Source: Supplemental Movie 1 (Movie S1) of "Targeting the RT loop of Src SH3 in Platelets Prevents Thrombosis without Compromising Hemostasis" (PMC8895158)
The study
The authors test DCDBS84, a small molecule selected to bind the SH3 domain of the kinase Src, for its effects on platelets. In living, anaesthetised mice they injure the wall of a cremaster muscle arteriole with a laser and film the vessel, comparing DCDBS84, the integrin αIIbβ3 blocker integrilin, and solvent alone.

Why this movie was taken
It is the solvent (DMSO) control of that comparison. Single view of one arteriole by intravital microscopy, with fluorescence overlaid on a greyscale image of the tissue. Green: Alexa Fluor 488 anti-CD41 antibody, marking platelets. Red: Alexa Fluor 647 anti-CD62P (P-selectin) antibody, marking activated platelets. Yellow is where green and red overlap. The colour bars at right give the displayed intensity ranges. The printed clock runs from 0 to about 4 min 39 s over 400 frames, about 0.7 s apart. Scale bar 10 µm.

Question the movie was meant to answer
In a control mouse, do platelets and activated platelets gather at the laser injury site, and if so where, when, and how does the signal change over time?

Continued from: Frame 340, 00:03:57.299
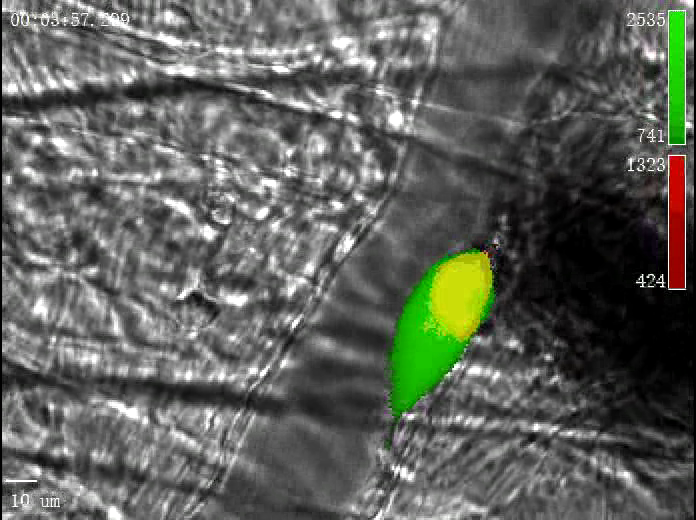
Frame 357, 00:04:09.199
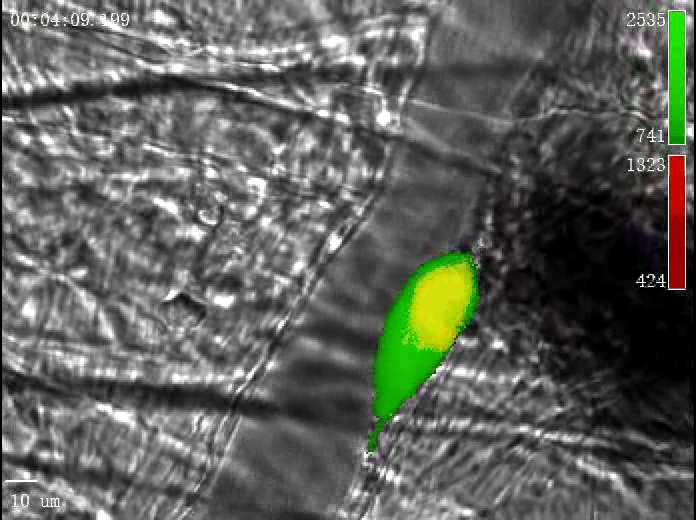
The thrombus remains in near-steady state, with no clear net gain or loss of platelets. The CD41-positive body stays about 60 µm long on the injured wall, follows the tissue when it shifts by about 5 µm, and leaves the channel open. A thin CD41 tail about 10 µm long shows beyond the narrow end only in the final frame, as the tissue jumps. Platelets already tethered there probably came briefly into better focus; real regrowth within 0.7 s is unlikely.

P-selectin keeps its area, so any further α-granule secretion is below detection. At the head's wall-side corner, P-selectin without CD41 slowly enlarges from about 2 to 8 µm² by 4 min 8 s, while the patch sits about 1 µm closer to the head. Stimulated endothelium, a thin edge of degranulated platelets or channel offset could each produce this. At about 4 min 7 s the signal briefly edges the whole head, and in the last frame it vanishes while CD41 alone rims the same side. These opposite one-frame jumps during motion point to movement between the two channels' exposures, so they say little about the corner and make the rim an unreliable sign of less activated platelets.

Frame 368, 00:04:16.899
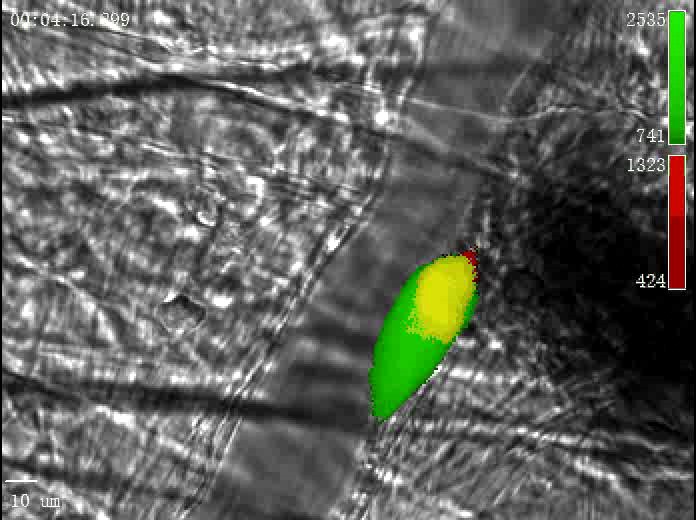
The thrombus remains in near-steady state, with platelet gain and loss still balanced. The CD41-positive body stays about 60 µm long, anchored to the injured wall beside an open channel. The thin tail drops below detection at once, leaving only faint specks near the wall for a few seconds. Its one-frame appearance during the tissue shift therefore fits tethered platelets passing through focus better than recruitment followed by shedding, although loss of a few platelets remains possible.

The P-selectin patch keeps its area, so there is no sign of further α-granule secretion. Within 0.7 s it returns to the position relative to CD41 that it held just before the shift, so its apparent move toward the head is only that return. P-selectin without CD41 also returns at the head's wall-side corner in the first frame and persists, growing from about 9 to 16 µm². In steadier tissue, motion between exposures alone cannot explain a lasting signal; a fixed channel offset, a thin edge of degranulated platelets or stimulated endothelium remain.

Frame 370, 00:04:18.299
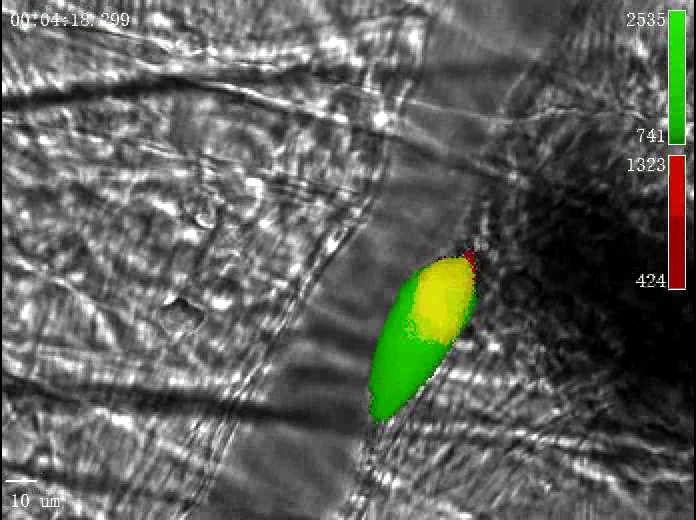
The thrombus did not visibly change over these 1.4 s, which is too short to reveal slow secretion, contraction or platelet loss. The CD41-positive body keeps its length of about 60 µm and stays on the injured wall through a tissue shift of about 1 µm. Its platelets therefore remain anchored, and the channel beside them stays open. The narrow end stays blunt, with no tail re-forming and no fragment leaving.

P-selectin keeps its extent in the wall-side head, so the degranulated platelets are being held in place, probably by αIIbβ3–fibrin(ogen) bridges and some fibrin. The P-selectin without CD41 at the head's corner persists but shrinks slightly, a change within tissue motion and display-floor flicker. Its persistence still argues against pure noise, but does not separate channel offset from a thin edge of degranulated platelets or stimulated endothelium.

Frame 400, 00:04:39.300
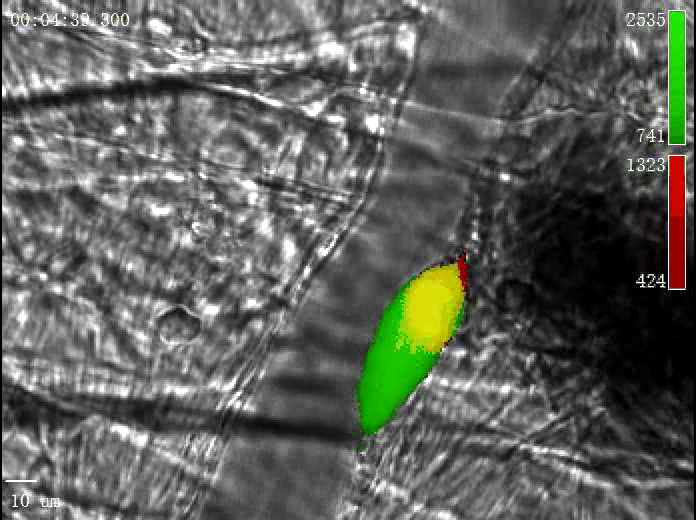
The thrombus ends the movie in near-steady state: its platelet body is still anchored, and its activated core may still be gaining slightly. The CD41-positive body stays about 60 µm long, moves roughly 3–4 µm with the tissue, and leaves the channel open. Faint CD41 beyond the narrow end returns by about 4 min 25 s and stays at the wall, fitting tethered platelets, and no fragment leaves.

P-selectin without CD41 lengthens from a small corner spot to a strip about 12 µm along the head's wall side, appearing mainly in a step near 4 min 26 s. Its luminal edge also advances by about 1 µm. Channel offset alone would not move both edges outward, so slow α-granule secretion or stimulated endothelium may contribute, although the tissue refocuses over the same period.

Overall, in this control mouse platelets gathered within seconds, reached their largest area between about 71 and 84 s, then fell by about a third, while detectable P-selectin began near 80 s and spread from the injured side to cover nearly half the remaining area. Growth, shrinkage, then stabilisation is the usual course of non-occlusive thrombi [PMC13004377]. The order fits a retained-thrombin core beneath a less activated shell, though thrombin was not measured here.

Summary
A resting arteriole wall keeps platelets quiescent; injury removes that restraint. Platelets attach, then recruit others through αIIbβ3–fibrinogen bridges, while the strongest stimulation also drives α-granule secretion. Here CD41-positive platelets appeared on one wall at about 3.5 s and formed a strip by 7 s. By 42 s they filled roughly half the lumen, and from about 71 to 84 s they held their largest area, about 1,600 µm², leaving roughly a quarter of the lumen open.

P-selectin first became detectable near 80 s at the wall-facing edge, expanded mainly from 99 s to 3 min 9 s, then rose only slowly to cover about 45% of the mass. Meanwhile the platelet mass shrank by about a third. Its width fell from roughly 36 µm at the peak to 28 µm at 2 min 57 s and 23 µm at the end, with length changing little. Most of the area loss came by about 2 min 38 s, and the "near-steady" later intervals hid a slow decline. The rounded head retreated about 10 µm along the wall while the P-selectin region did not, so the less activated platelets were the ones lost or displaced. No large fragment left. Growth, shrinkage and stabilisation, with activation attributed to uneven thrombin, match other non-occlusive thrombi [PMC13004377].

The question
Yes: in this control mouse both platelets and activated platelets gathered on one wall stretch. Platelets are absent at 0 s, near their maximum at 1 min 27.5 s, and reduced but persistent at 4 min 39 s. P-selectin is a speck at 1 min 27.5 s, a compact patch at 2 min 57 s and larger at 3 min 56 s, always on the injured side, over the head-side part of the first adhesion strip.

The movie answers where and when clearly, but how much only partly. Display floors hide weak signal, colour overlays and compression make intensity approximate, focus drifts, and the laser pulse is not visible, so the injury site is inferred. One vessel cannot show typical behaviour or any drug effect.

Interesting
1. Total platelet area shrinks while the P-selectin area grows. Actomyosin contraction, shell shedding or both could explain this. The narrowing is fairly certain, its cause is not, but CD41 brightness does not rise as the mass narrows, which argues against contraction alone unless bleaching hides it. Tracking photoactivated platelets in three dimensions, with and without myosin inhibition, would separate them.

2. P-selectin lags adhesion by about 75 s and begins at the head end of the first strip, not along the whole injured side. Retained thrombin may be uneven; a model of this injury fitted best when thrombin came from its upstream half [PMC13004377], but flow direction is only inferred here from the tail. The delay in signal is clear, though slow antibody entry could contribute. A thrombin sensor, fibrin imaging, hirudin and a smaller P-selectin probe would test this.

3. P-selectin without CD41 persists at the head's wall corner from about 3 min 50 s and lengthens after 4 min 25 s. It could be stimulated endothelium or thinly spread degranulated platelets. The companion DCDBS84 movie also shows P-selectin without CD41 at its injured wall as CD41 fades, so this is not peculiar to one recording. Confidence in the source is low, because channel offset and focus also vary. Simultaneous two-channel imaging with an endothelial marker, and mice lacking P-selectin only in platelets, would distinguish these.

